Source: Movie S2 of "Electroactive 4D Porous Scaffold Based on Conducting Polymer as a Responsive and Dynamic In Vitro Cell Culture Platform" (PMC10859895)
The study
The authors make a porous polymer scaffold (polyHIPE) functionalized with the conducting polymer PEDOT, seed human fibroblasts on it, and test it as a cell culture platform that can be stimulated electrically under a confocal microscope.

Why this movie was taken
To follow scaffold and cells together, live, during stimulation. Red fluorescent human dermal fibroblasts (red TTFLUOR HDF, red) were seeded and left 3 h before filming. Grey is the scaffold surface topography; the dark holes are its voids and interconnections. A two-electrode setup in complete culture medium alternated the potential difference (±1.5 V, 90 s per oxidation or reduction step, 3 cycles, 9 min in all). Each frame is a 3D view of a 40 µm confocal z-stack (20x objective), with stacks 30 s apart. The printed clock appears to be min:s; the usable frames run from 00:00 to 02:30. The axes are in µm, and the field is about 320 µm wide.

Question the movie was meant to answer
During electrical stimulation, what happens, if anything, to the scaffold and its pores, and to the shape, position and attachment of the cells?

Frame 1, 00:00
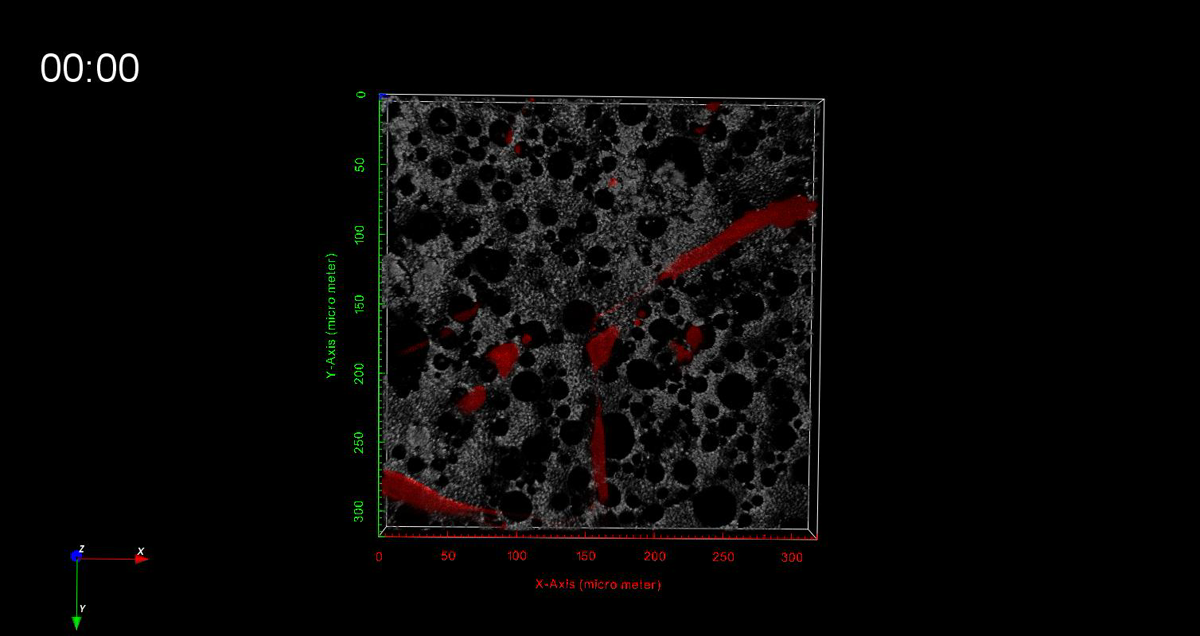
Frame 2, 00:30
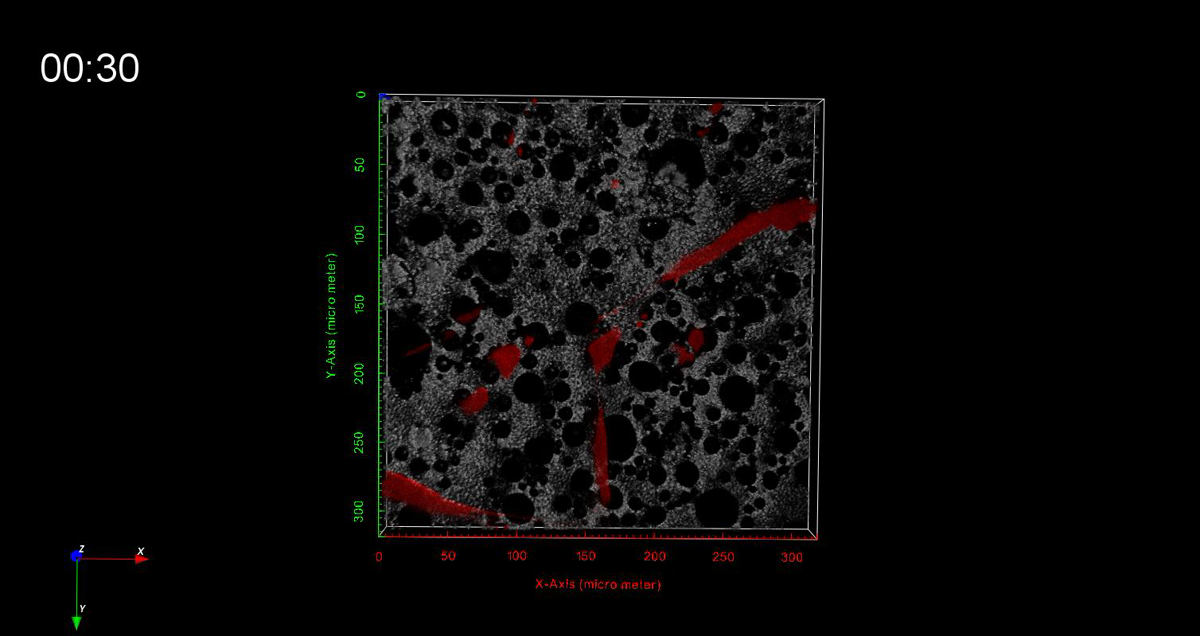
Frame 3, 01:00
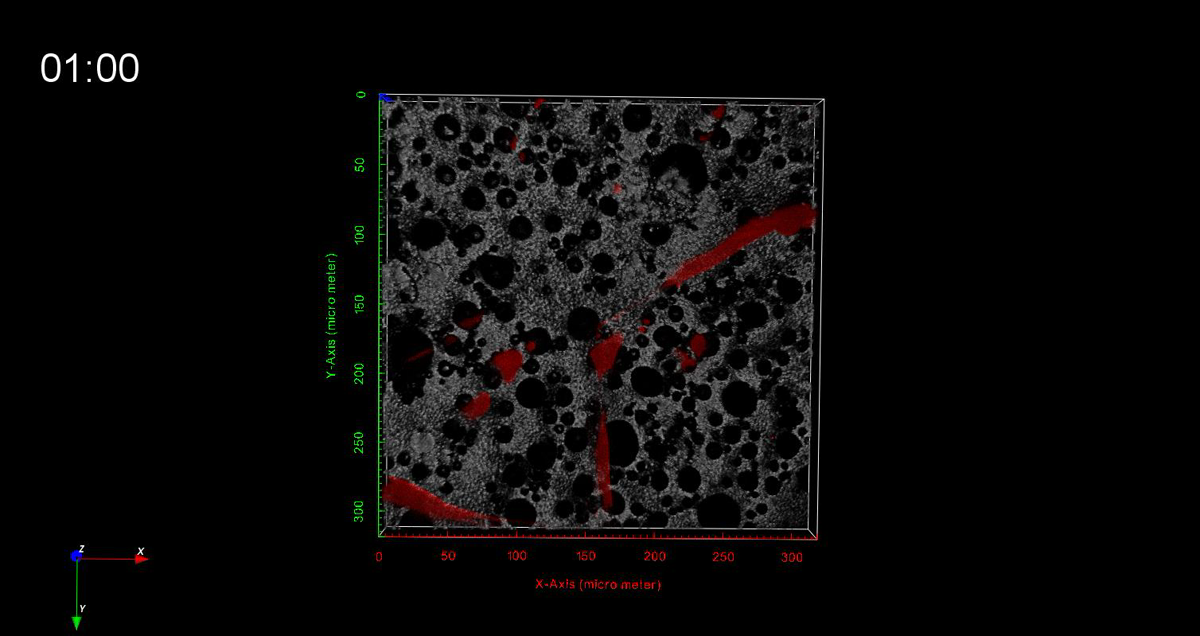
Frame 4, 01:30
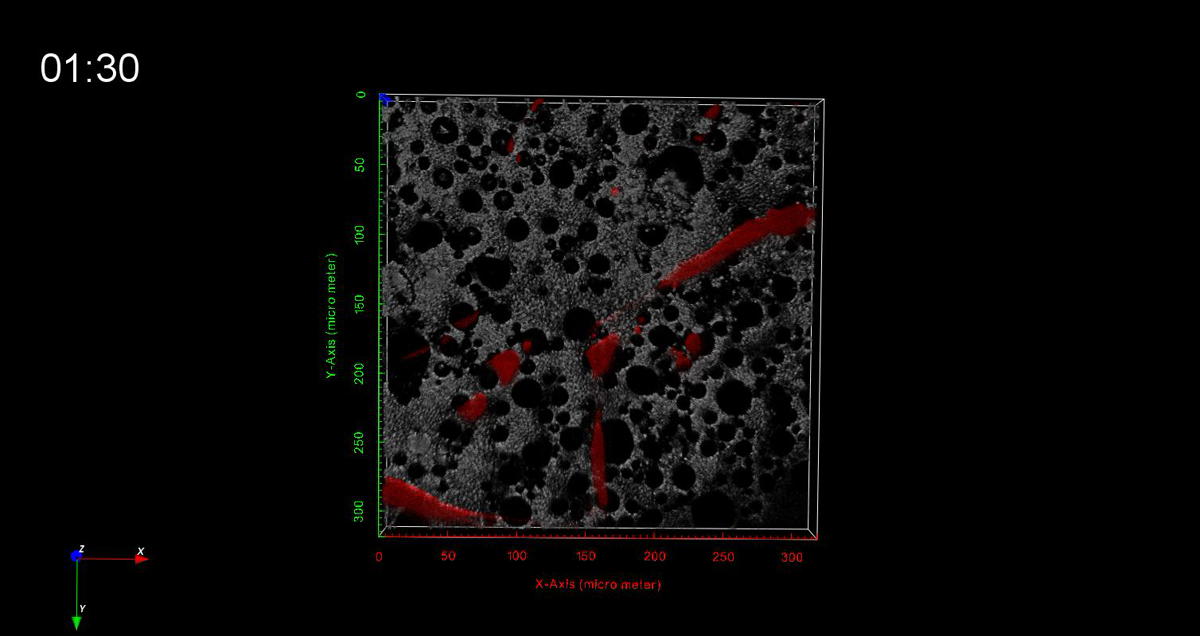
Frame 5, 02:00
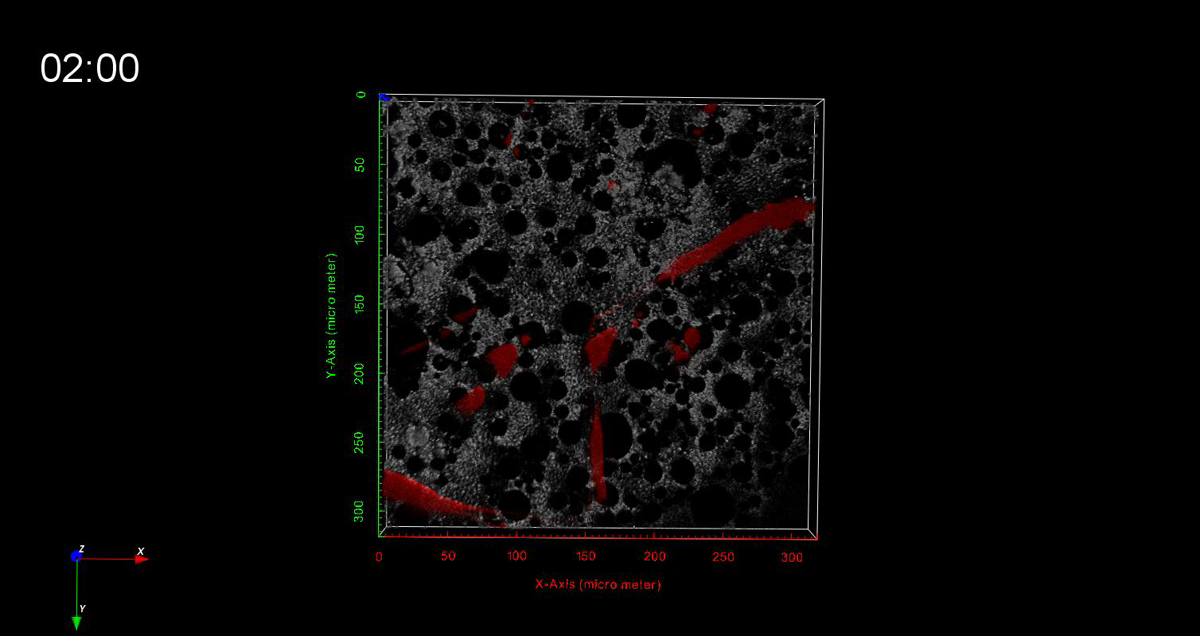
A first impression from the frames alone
The scaffold makes a reversible excursion of several micrometres that repeats with the voltage cycle. In frames 1-6, voids and cells move together about 6 µm by 01:00 and return to within about 1 µm of the start by 02:00-02:30. The earlier measurements in the summary report the same excursion twice more, every 3 min, the length of one oxidation/reduction cycle; frames 7-19 are not on the contact sheets shown here. PEDOT exchanges ions and solvent when switched, and can change volume (established). Inference: the porous scaffold bends or swells as a whole and acts as an electroactuator under the cells. The background describes electrical stimulation, not a moving substrate.

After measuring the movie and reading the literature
Scaffold shifts sideways with every voltage cycle
In this one field the conducting scaffold slides 6-8 µm and back in each of three voltage cycles, carrying its cells with it; the authors built and report such electrical actuation, although here it appears mostly as a shift and only slightly as an in-plane squeeze.

In this field the scaffold under the fibroblasts moves in step with a 3 min rhythm, the length of one voltage cycle. In 3 of 3 cycles, 289 of 289 patches of the void pattern shift together, peaking at 6.0, 7.2 and 8.0 µm at the field centre, and all return to within 1.1 µm. The reader's statement about frames 7-19 is right. The x shift recovers one stack before the y shift, and the peak creeps upward. All 8 red objects follow, with residuals up to 0.9 µm for six, 1.3 and 1.5 µm for the other two. They stay attached.

The cause is untested. Nothing on the glass is imaged, and there is no voltage log, no-voltage or uncoated control. Stage drift is unlikely given a lag correlation of 0.99, but movement of the holder by the actuating discs is not excluded.

What kind of motion is it? Mostly translation. Field-average in-plane strain is 1.2% or less, and the method recovers an injected 3%. Locally, contraction reaches 2.2% in the first stack after the inferred switch. A simple scale change, as produced by 10-12 µm of depth in this perspective view, explains 76-94% of the gradient. The same perspective cannot fake the 6 µm shift. Pores do narrow: 18 of 23 in all three cycles, median 3.3-3.9% just after the switch.

Several results limit the claim. The large lateral shift is not seen in Movie S1, where structures mainly leave and re-enter focus. In Figure 8A, another field, stills at 1.5 and 2.5 min differ by about 3 µm or less by eye. The apparent contraction comes with inferred oxidation, opposite to the paper's scheme. The size and direction therefore belong to this field.

The source paper already presents an electroactuator with reversible, multiaxial, whole-sample motion, and plots porosity beside current. The reader's inference is the paper's design, omitted from the background text. I found no report of translation or strain in the passages, figures 6-8 or supplement examined.

A caution remains. Our dark area, shifted by half a minute, follows Figure 8B at r = 0.985, and brightness accounts for about half its swing. The stated 10% deformation of cells is not seen as field-average in-plane strain here, but depth is untested and this is a rendering. A polypyrrole wire displacing osteoblasts by about 8 µm is comparable. Real, expected, and worth raw stacks with beads.

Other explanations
1. Holder, rod or chamber moved by the actuating discs (still voltage-driven): about 18%. For: rods and a printed holder press on both discs; the motion is nearly rigid; Fig. 8A lacks it. Untested without a bead.

2. Stage/focus drift or rendering: about 5%. Against: 3 min period with lag-6 r = 0.99, static axis. Perspective: box front and back faces differ by about 3% in size but their centres by only about 1.4 µm, so depth change cannot give a 6 µm shift.

3. Perspective as the source of the apparent strain: quite possible. A pure scale change (-0.8 to -1.0%) explains 76-77% of the displacement gradient at f4/f10/f16 and 93-94% at f5/f11/f17, equal to 10-12 µm of depth if the box is the 40 µm stack. This also supports a height change.

4. Motion during the 30 s stack: likely part of the remaining 23% at f4/f10/f16 (dy 6.4 at top, 4.0 at bottom).

5. Large in-plane swelling (10% volume, about 3% linear if isotropic): not supported on field average; local values reach -2.2% just after the switch. Vertical swelling untested.

6. PEDOT colour change at 633 nm: may alter brightness, not position. Movie S1 has less bright area in the state Fig. 6D labels reduced; Movie S2 is brighter in inferred reduction.

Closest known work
Nearest: PMC10859895 (opened), the source itself. Same: voltage-timed reversible actuation under attached fibroblasts. Left as new: only the form of motion in this one field (translation much larger than in-plane strain).
PMC13097529 (opened in passages): polypyrrole wire displaces osteoblasts by about 8 µm in a live time-lapse. Same: conducting polymer carries cells by micrometres per voltage step. Differs: cation-driven solid wire, no porous bed; published later.
PMC11935962 (opened in passages): polythiophene-coated mesh whose pores reversibly open and close by over 30 µm; no cells.
PMC11117532 (opened in passages): PEDOT:PSS/Nafion array with out-of-plane deformation intended for cell stimulation.
PMC7805747 (opened in passages): review of PEDOT actuators; ion and water exchange gives volume change and bending.
Svennersten et al. 2011: seen only as a citation, not opened.

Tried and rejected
First registration window was off-centre; repeated on the correct box. Checks failed on a software argument. Rejected: overlay/camera movement; perspective as cause of the translation; cell migration over the scaffold (one central cell creeps about 0.9 µm in 9 min, too small to claim); large field-average dilation (3% injection recovered). Narrowed on checking: 'strain never exceeds 1.2%' holds only for the field average; 'compact cells within 0.9 µm' fails for one small object (1.3 µm). Movie S1 global tracking is weak because structures leave focus; one tile (5.8, 4.9 µm; match 0.5 or less) was ignored. Gain alone does not explain the whole dark-area swing.

